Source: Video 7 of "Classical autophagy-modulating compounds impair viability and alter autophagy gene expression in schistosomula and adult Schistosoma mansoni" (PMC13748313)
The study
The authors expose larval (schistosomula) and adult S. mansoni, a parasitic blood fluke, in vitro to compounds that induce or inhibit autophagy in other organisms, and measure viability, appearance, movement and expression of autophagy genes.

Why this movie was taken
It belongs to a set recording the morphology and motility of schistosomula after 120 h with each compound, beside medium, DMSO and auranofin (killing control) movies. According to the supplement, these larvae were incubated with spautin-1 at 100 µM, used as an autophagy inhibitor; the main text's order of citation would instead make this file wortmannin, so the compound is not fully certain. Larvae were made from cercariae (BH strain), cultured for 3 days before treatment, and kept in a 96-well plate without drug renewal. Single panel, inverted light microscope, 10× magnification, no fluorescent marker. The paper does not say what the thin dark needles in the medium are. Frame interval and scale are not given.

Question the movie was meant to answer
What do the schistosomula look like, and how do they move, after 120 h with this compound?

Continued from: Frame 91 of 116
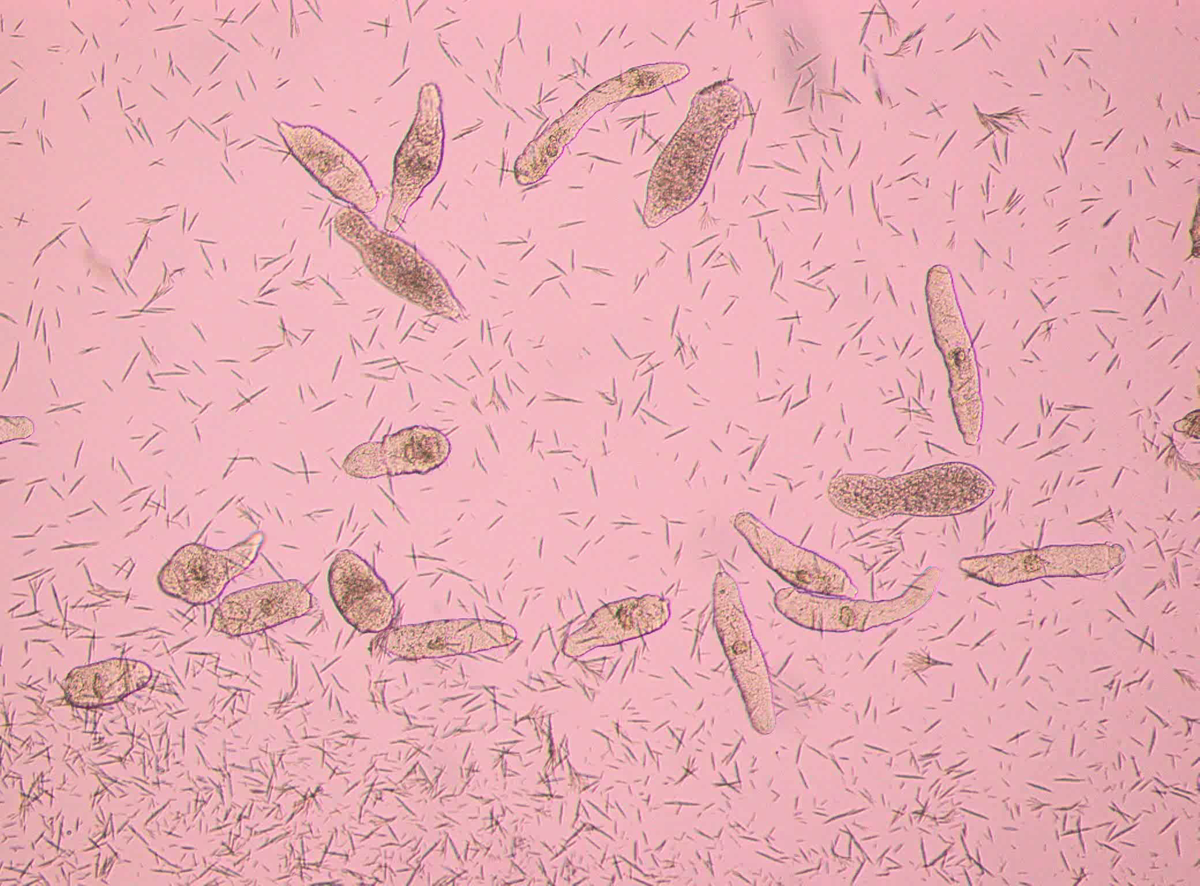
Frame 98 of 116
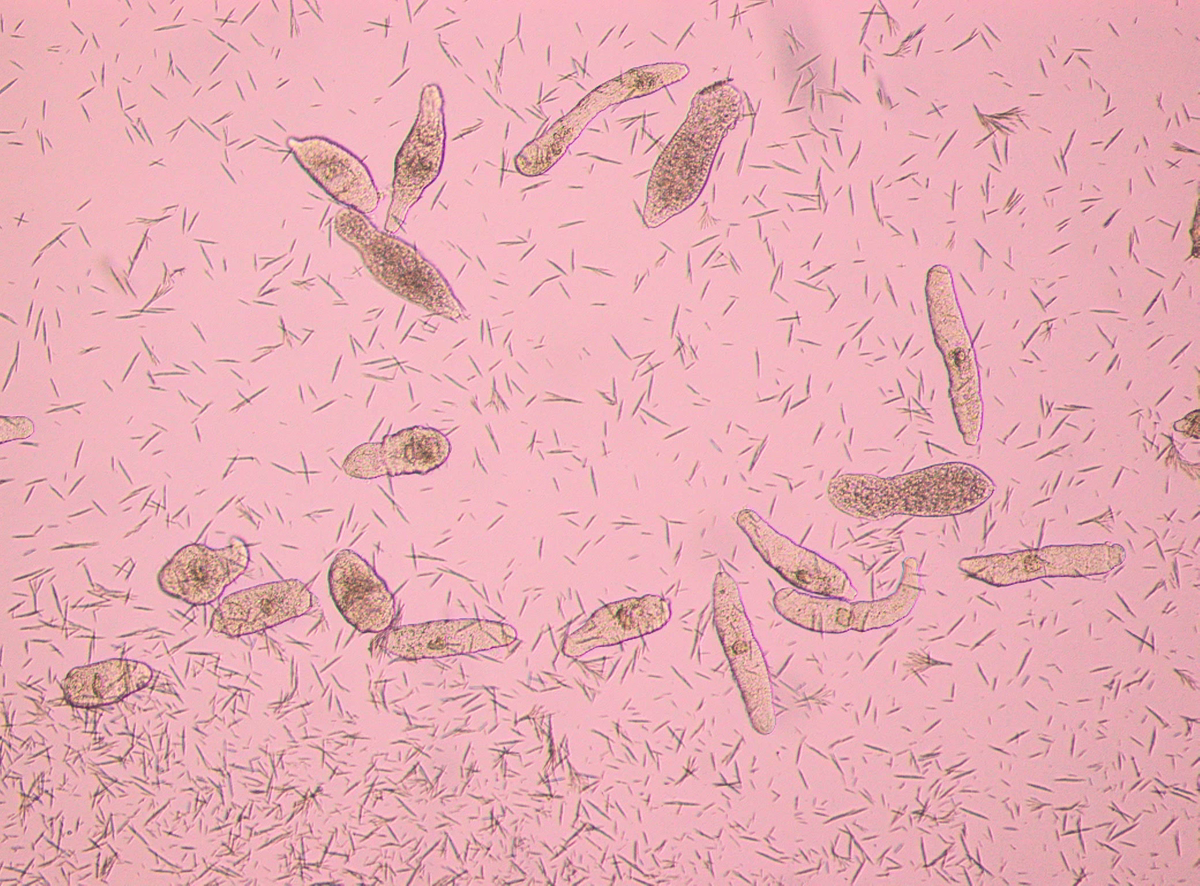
Four larvae contract at the same time, so muscle control persists in several animals. The translucent larva at upper left retracts its free tip and thickens as it shortens, with most of the movement early. That is what longitudinal fibres shortening along a body of nearly constant volume should produce, and it makes this animal's viability clearer than the small tip change at frame 90 did. The slender larva at the top, which had been shortening slowly, now does so several times faster per frame, losing about 5% of its length in these few frames.

The tapered larva at lower left curls its narrow half into a tight hook back toward its broad half, and the arched larva at right turns its free end up more steeply. In both, fibres on the inner side of the bend are probably shortening while the other end stays anchored, so bending still does not become crawling. The arched larva's upper neighbour pivots, one end rising as the other sinks, with little change of shape; it is probably being pushed. The dark-centred larva beside the shortening one leans slightly, for a reason the frames do not show.

The pinched larva keeps its waist, and the three large, granular larvae stay still, including the one touching the shortening larva.

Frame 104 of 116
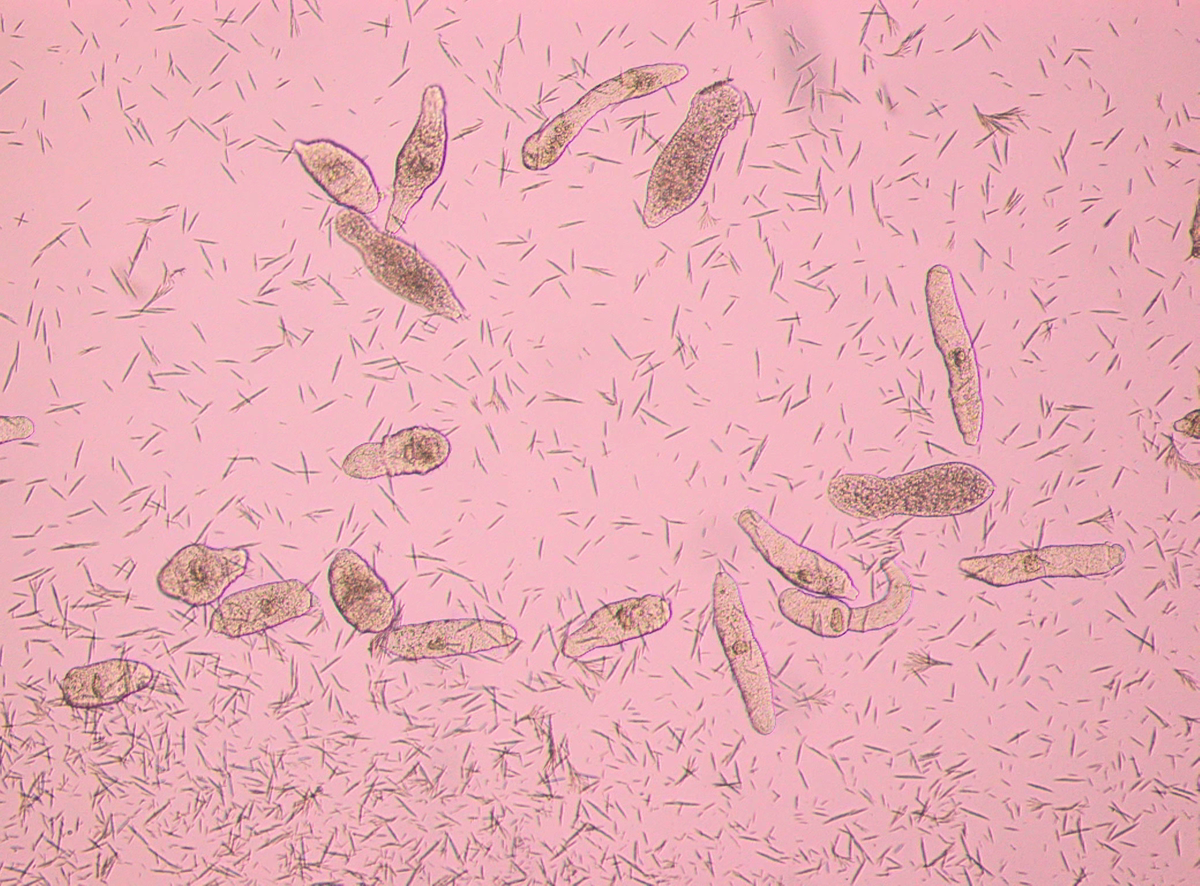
The two most active larvae take their contractions further, with longitudinal muscle now dominating. The tapered larva at lower left draws its hooked narrow half almost wholly into its body, leaving a broad teardrop with a short tip. Since the same half was long and curved before, fibres running its length have probably shortened after bending it.

The arched larva at right curls its free end further inward against nearby needles, and may be pushing or dragging them. Its other half shortens and rounds up, with a notch forming at mid-body. The ring beside the notch, round when the larva was extended, is squeezed into a narrow oval, as expected if circular fibres tighten there; the ring is possibly the ventral sucker. Both halves are now active, yet the animal still does not crawl.

The slender larva at the top keeps shortening at its faster pace, and the translucent one at upper left shortens slightly more. The dark-centred larva next to it leans further with its lower end in place, either by bending or by being moved. The pinched larva keeps its waist, and the large, granular larvae remain still.

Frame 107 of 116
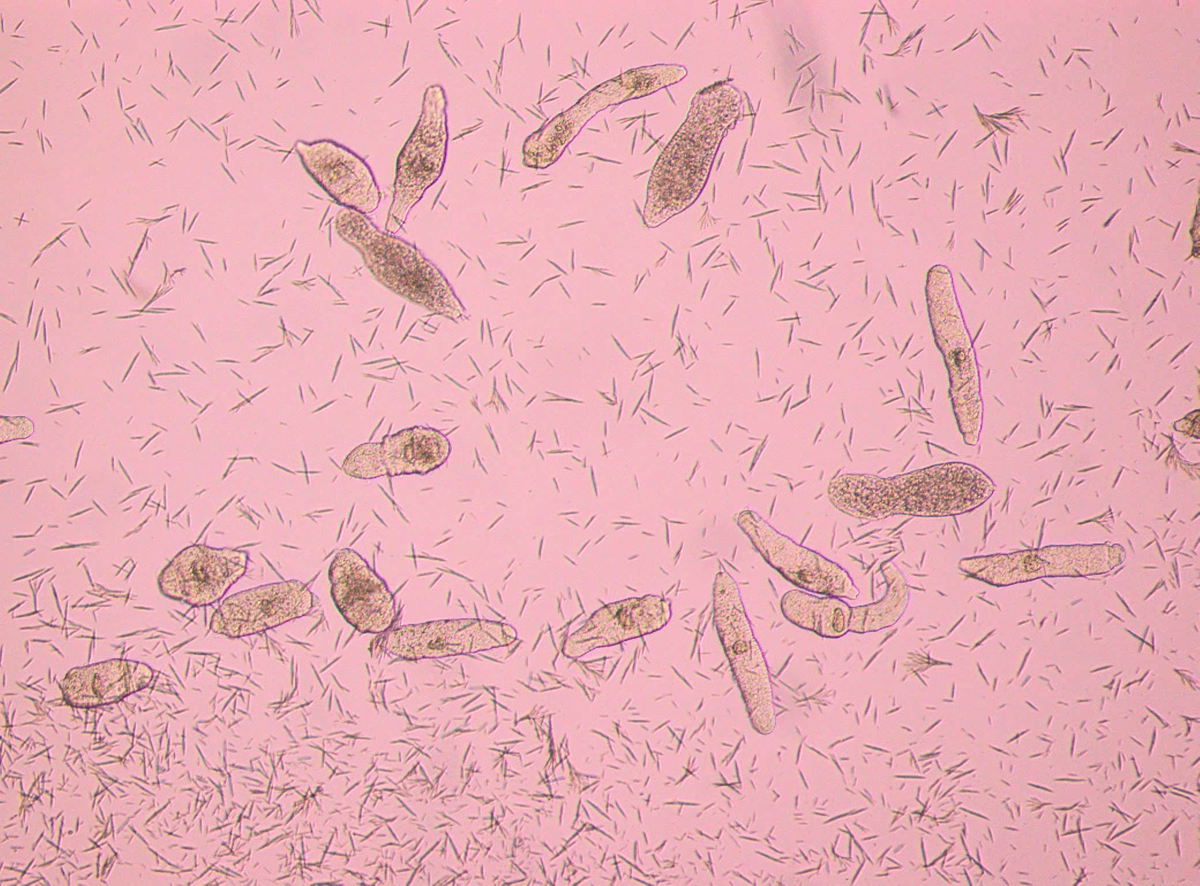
The larvae mostly hold the contractions they had built up, so their longitudinal muscle is probably maintaining tension rather than entering a stretching phase. The tapered larva at lower left keeps its compact teardrop and short tip. Its narrow half has not re-extended, which suggests a sustained contraction, though the interval is too short to tell whether it will relax.

The arched larva at right still adjusts slightly: its rounded end draws in toward mid-body and the outer side of its curved half moves inward a little, so the bend tightens marginally. Fibres along both halves are probably still shortening slowly. The ring near the notch stays visible, still compatible with a ventral sucker but not proof of one.

A new contraction starts in the dark oval larva, where a shallow notch appears on one side of its upper half and deepens a little. Circular fibres there are probably beginning to tighten. The translucent larva at upper left may retract its tip slightly more. The pinched larva keeps its waist, and the large, granular larvae remain still.

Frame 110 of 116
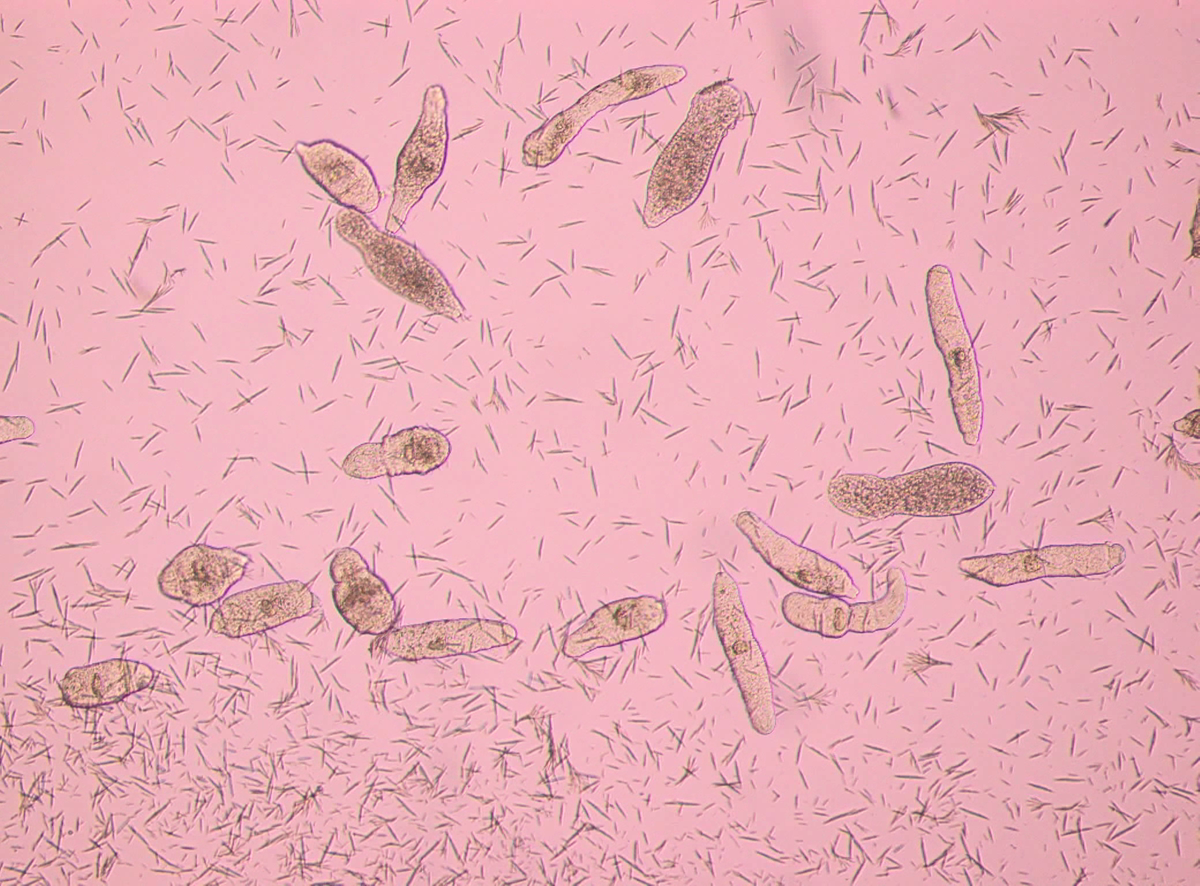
The dark oval larva beside the end of a horizontal, translucent neighbour now completes a squeeze: the notch on one side of its upper half deepens, a second forms opposite, and together they set off a rounded knob. Circular fibres there are probably tightening in a ring while the lower half stays broad and in place. The change builds over several frames, so it is a slow contraction rather than a twitch. This animal had earlier drawn in and re-extended its upper end, and it is darker than most responders, so darkness alone does not mean death. Its tissue is not as coarsely granular throughout as that of the three large larvae, which are still motionless, so it argues only weakly for life in them.

The translucent larva between it and the slender group draws in and rounds its upper end slightly, probably by weak longitudinal shortening. The arched larva begins to pull back its curled tip, which becomes blunter and thicker; its mid-body ring is still visible. The tapered larva stays compact, the pinched larva keeps its waist, and none crawls.

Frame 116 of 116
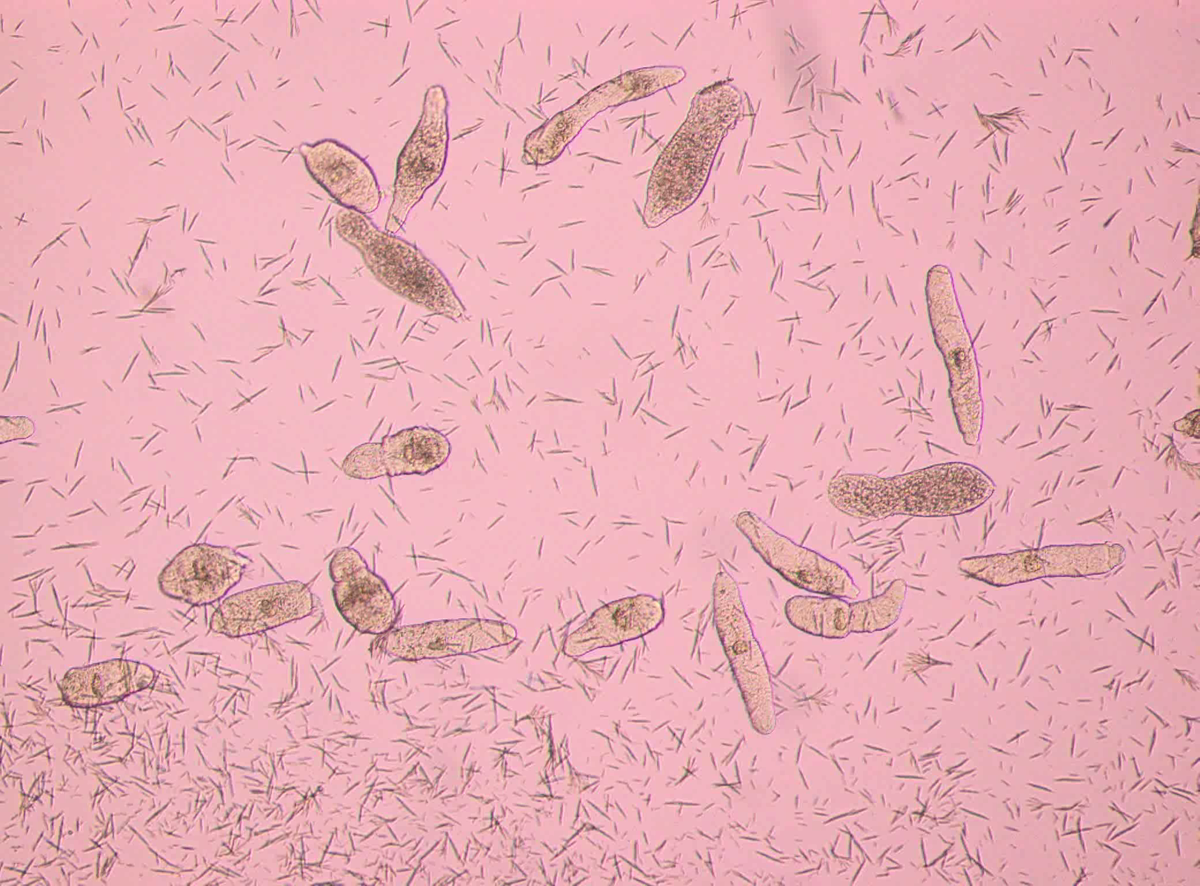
The arched larva at right now shortens its bent half rather than bending it further. Its upturned tip steadily pulls back toward mid-body, the hook opens into a short, thick wedge, and its other end draws in slightly. Longitudinal fibres on the outer side of the bend have probably joined those on the inner side. The tapered larva at lower left showed the same order, bending and then retracting, and it stays compact.

The translucent larva at upper left retracts its tip a little more. The dark oval larva holds its new waist and knob, so that squeeze is sustained.

By the end of the movie, about half of the larvae have changed shape, so they retain working muscle, and their outlines are intact, but their movements are slow, mostly local and without crawling. The pinched larva never released its waist, though it had tilted its rounder half earlier, so it is probably alive. The three large, granular larvae never clearly moved and are probably paralysed or dead. Four translucent larvae, among them the upright one and the nearly horizontal one, did not move either; they may be resting, or paralysed before any visible damage. Attributing this mixture to the compound requires the medium and DMSO movies.

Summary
Schistosomula change shape by working circular and longitudinal muscle against a fluid-rich body under a living tegument. After 120 h of treatment, about half of the 18 larvae well inside the field still did this, slowly and mostly in place. The slender larva held its length at first, then shortened slowly from about frame 24 and several times faster around frames 91–103, ending roughly a third shorter. The tapered larva bent, formed a waist at frame 70, swung its narrow half down and back up (76–91), then hooked and drew it in (98–104). The lower touching larva formed a collar behind its tip (21), moved the narrowing further back (58), arched (90), and shortened (116). The upper-left larva retracted into an oval (90–116). A dark oval larva drew in its upper end by frame 21, refilled it by about 80, and squeezed a waist (107–110). The pinched larva kept its waist but swung its rounder half early, so it was probably alive. Three large granular larvae and four translucent ones never clearly moved. No larva crawled.

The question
The movie describes appearance clearly and movement partly. Most larvae kept continuous outlines and translucent tissue, while three were dark and coarsely granular (frames 1 and 116). Movement was slow, intermittent and local, with stronger bending and shortening late (frames 70, 90–91, 98–104, 110, 116). In the paper's medium and DMSO movies nearly every larva reshapes itself, also largely in place, so the lack of crawling need not be a drug effect; the larger share of motionless larvae here may be. In the auranofin movie every larva is granular and still, which supports paralysis or death in the three granular larvae. One such larva also occurs in the medium movie, so some may be background loss. One field per condition and unknown frame intervals prevent a firm comparison of speed or survival. The needles are absent from the medium, DMSO, auranofin and wortmannin-labelled movies, which supports undissolved compound, but this is unproven.

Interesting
Four translucent larvae with intact outlines stayed as still as the granular ones (frames 1–116). Paralysis may precede visible damage, or they may be resting. If the compound is spautin-1, energy failure is a rival to blocked autophagy, since it inhibits mitochondrial complex I in mammalian cell work (PMC9262966). Confidence is high for the stillness and low for the cause. Gentle stimulation, ATP and respiration measurements, and washout would test this.

Shortening outweighed lengthening (frames 43, 104, 116), and several separate larvae contracted most strongly together around frames 90–104. Yet the dark oval larva re-extended its end, and the tapered larva's oval neighbour lengthened by roughly a tenth, so relaxation is not lost. The shared timing may be chance, a common stimulus such as warming by the lamp, or uneven frame timing. Confidence is moderate for the pattern and low for its cause. Longer, timed recordings with DMSO controls would test it.

The granular larvae kept continuous outlines while motionless, so internal tissue may fail before the tegument ruptures. In other drug-treated schistosomula, vacuoles with membranous contents came before death (PMC6272620), but granules here could equally be lipid or general decay. Confidence is moderate for damage and low for autophagy involvement. Electron microscopy, viability dyes, and ATG8 lipidation with and without a lysosomal inhibitor would distinguish these.

